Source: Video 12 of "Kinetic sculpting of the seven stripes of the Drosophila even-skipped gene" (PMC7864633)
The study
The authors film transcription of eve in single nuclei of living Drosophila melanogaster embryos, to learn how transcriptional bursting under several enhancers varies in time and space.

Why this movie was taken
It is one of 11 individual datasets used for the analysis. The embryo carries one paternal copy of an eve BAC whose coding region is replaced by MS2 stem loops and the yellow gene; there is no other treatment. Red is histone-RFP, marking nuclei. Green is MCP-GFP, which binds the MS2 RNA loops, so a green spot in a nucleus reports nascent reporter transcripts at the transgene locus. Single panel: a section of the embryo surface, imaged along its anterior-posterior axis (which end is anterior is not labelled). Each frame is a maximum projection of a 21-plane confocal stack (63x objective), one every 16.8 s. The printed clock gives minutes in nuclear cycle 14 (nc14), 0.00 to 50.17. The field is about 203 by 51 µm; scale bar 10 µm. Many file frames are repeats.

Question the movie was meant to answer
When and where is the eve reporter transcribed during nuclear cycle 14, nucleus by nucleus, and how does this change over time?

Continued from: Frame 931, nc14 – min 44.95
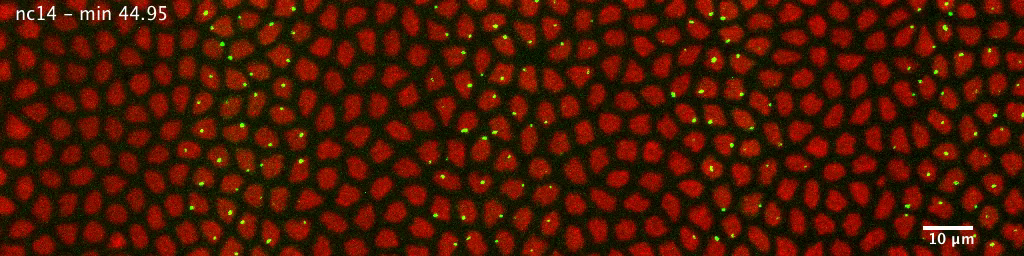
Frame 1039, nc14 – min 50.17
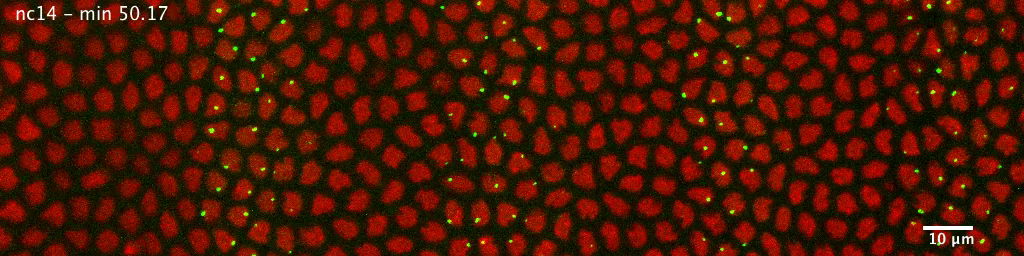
The embryo is compacting its eve domains as gastrulation presumably nears, mainly by silencing their flanks facing mid-field or beyond. In the early-side domain, several loci along the inner flank fade to nothing between about 46 and 49 min, one after another, although some neighbours keep firing, so its MCP-GFP spots are left mainly in about three ragged columns of nuclei. The mid-field domain loses a similar set on its flank away from the early-dividing end, the next domain loses a few, and the far-edge group persists. Outer borders mostly travel with their nuclei. One close-up locus at the mid-field border fades to a trace by about 47.6 min while its nucleus stays in focus, so reduced polymerase loading is more likely than sinking; the cause, repression or a burst ending, is unresolved.

Nuclei in the silent zone drift together about 2 µm toward mid-field, keeping neighbours. Several become notched or lobed by 48–50 min. In other work, lamina growth and microtubule forces fold blastoderm nuclei, a plausible cause here.

Overall, brief broad activation gave way to four domains by about 20 min, continually refined by independently starting and stopping loci, then carried by moving tissue.

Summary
The blastoderm embryo turns transcription factor inputs along its axis into eve stripes, with each nucleus's single reporter locus firing on its own. At 0 min, a mitotic wave was completing division thirteen, and the last daughters had separated by about 2 min. Nuclei rounded and swelled as chromatin decondensed. The first reporter loci fired at about 3 min, while most nuclei were still rebuilding; about fifty nuclei were active by 6.4 min and nearly 140 by 8.7 min. The extreme early-dividing end then fell silent by about 11 min. Between 11 and 20 min, broad activity resolved into four domains, as loci between them stopped firing and others inside switched on. From 21 to about 38 min, domains were adjusted by recruitment and silencing at their flanks, probably under changing gap repression. After about 37 min, the cortex drifted and nuclei became angular or lobed, yet the domains persisted to 50 min, losing loci mainly from their flanks away from the early-dividing end.

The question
The movie answers when and where clearly for the whole pattern, and partly for each nucleus. Reporter transcription is undetected at 0 min, sporadic at 4.35 min, and broad by 8.7 min. At 11.31 min, it is concentrated in one broad band with scattered activity beyond. Four domains show at 23.49 min and still at 50.17 min, about 45 µm apart; the three lying fully inside the field have narrowed. The study's own analysis animation of this embryo labels them as stripes 1 to 4, starting from the early-dividing end, which is therefore anterior; the frames alone do not show this. Individual loci start, fade and sometimes refire out of step with their neighbours. Bursts cannot be timed by eye, because RNA persists while polymerases finish and depth alters brightness. Which enhancer drives each burst is not shown, and this is one embryo.

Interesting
1. Onset ran from anterior to posterior, roughly along the mitotic wave, but the wave is probably not the reason. Posterior nuclei rounded only about 0.7 min late yet fired about two minutes late. In a second embryo of the study (EVE_D9), whose stripes are laid out the same way, the wave ran the opposite way along the axis and onset was still slightly anterior-first. Position may set most of the axial order, with mitotic recovery adding a smaller delay. I am fairly sure of the comparison, moderately of the cause. Regressing each nucleus's onset on its anaphase time and position across all eleven embryos would test this.

2. At about 21–38 min, the mid-field, next and far-edge domains (stripes 2, 3 and 4) each recruited nuclei on their anterior flank, against or without nuclear movement. This could be gap repressors withdrawing: in other work, Giant sets the anterior border of stripe 2, and Hunchback represses the stripe 3 and 4 enhancers (PMC10948998). I am sure of the recruitment, but not of the cause. Tracking nuclei with live Giant and Hunchback reporters would help.

3. Undersized nuclei kept leaving the surface. A mid-field pair shrank and vanished by about 18.3 min, leaving a gap; a third, near the far-edge domain, was gone by 17.4 min, and its compact neighbour by about 42.6 min. They could be defective daughters removed from the cortex. The losses are clear, sinking is likely, and the pair's kinship is a guess. Deeper stacks with lineage tracking from nc13, and checkpoint kinase (Chk2) mutants, would test this.

